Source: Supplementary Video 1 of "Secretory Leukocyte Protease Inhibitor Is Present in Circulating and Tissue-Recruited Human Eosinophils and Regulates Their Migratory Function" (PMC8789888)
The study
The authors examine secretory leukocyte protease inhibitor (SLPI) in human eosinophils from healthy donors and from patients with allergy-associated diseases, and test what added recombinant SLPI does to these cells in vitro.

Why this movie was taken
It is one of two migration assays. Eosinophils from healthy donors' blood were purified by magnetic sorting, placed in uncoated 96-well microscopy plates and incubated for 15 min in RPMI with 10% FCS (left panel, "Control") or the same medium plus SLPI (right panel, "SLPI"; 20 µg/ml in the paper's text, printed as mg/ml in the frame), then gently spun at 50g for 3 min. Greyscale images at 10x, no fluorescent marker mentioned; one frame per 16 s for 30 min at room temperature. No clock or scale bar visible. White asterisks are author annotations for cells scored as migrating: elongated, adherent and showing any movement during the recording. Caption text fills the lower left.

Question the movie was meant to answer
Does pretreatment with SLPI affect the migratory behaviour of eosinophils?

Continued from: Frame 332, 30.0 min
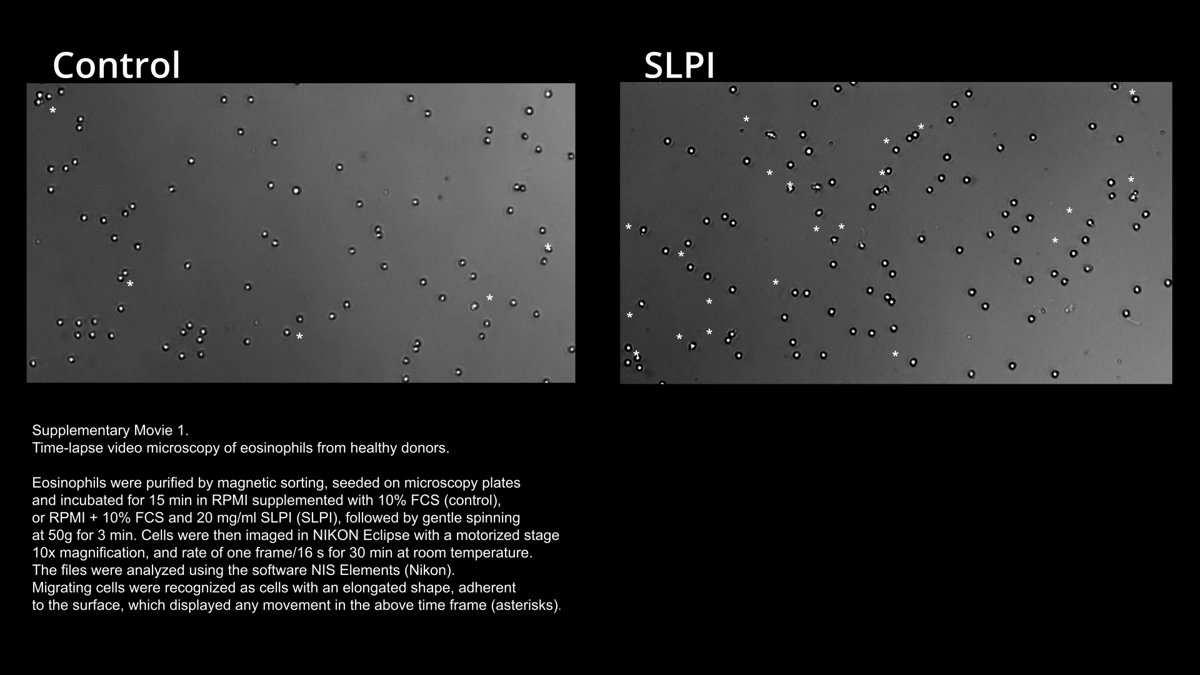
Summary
Blood eosinophils normally circulate round. When activated, they polarise: actin pushes out an edge, integrins grip and myosin pulls in the rear. At 0 min most cells in both wells were round, but most of the marked SLPI-treated cells were already elongated or irregular, so polarisation probably began during pretreatment or settling. In the control, three of the five marked cells rounded up by about 10 min. One of these then drew a third of a cell width from its neighbour while round, within the range of passive drift. In the SLPI well, marked cells extended, pivoted and retracted over minutes. At least six that began irregular ended round, while about half of the scored cells were still irregular at 29.9 min. One persistently irregular SLPI-treated cell approached two round neighbours from about 11 min and touched one by about 25 min, travelling about a cell width beyond the local drift, probably by slow crawling. Most cells in both wells stayed round. Protrusions formed repeatedly but probably lacked the stable front and durable grip needed for sustained travel, with room temperature probably slowing everything.

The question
Partly. By the authors' criterion, SLPI pretreatment is associated with more migratory eosinophils: 21 marked cells of roughly a hundred against five of roughly eighty. The shapes seen at 0 min and throughout support more cells polarising and remodelling. Seven of nineteen followed SLPI-treated marked cells ended nearly a cell width or more out of step with their round neighbours, against about one in ten unmarked round cells; at least two of the seven largely held their place while neighbours drifted past. The movie does not show faster crawling: displacement is about a cell width in half an hour, and one persistently elongated control cell shifted by a similar amount. The asterisks are the authors' scoring, which accepts any movement, and drift hides small displacements. One field per condition, with no visible replicate, cannot establish the size, cause or reproducibility of the effect.

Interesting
First, polarity reversed repeatedly without travel, clearest in one SLPI-treated cell from 15 to 23 min, while other cells retracted and did not re-extend. Protrusion may be uncoupled from stable adhesion. I am moderately confident, since tilt can mimic rounding at 10x. Imaging actin with interference reflection at 37 °C, on plastic and on ICAM-1 or VCAM-1, would test this.

Second, only a subset responded while close neighbours stayed round. These could be primed cells, or cells with better surface contact. Heterogeneity is clear; its cause is a guess. In mouse eosinophils, losing their own SLPI left chemotaxis unchanged but increased invasion after LPS (PMC5693852), so added SLPI need not act like the cell's own. Staining live cells for activated Mac-1 and bound SLPI before tracking would test it, with protease-inactive SLPI showing whether inhibition matters.

Third, one triangular SLPI-treated cell near the upper edge stayed almost fixed for about 25 min while round neighbours drifted by about a cell width, then rounded up. It was probably firmly attached. This is not general: from 15 to 19 min marked cells drifted as far as round ones. Controlled flow detachment, with and without Mac-1-blocking antibody, would measure adhesion in each shape class.

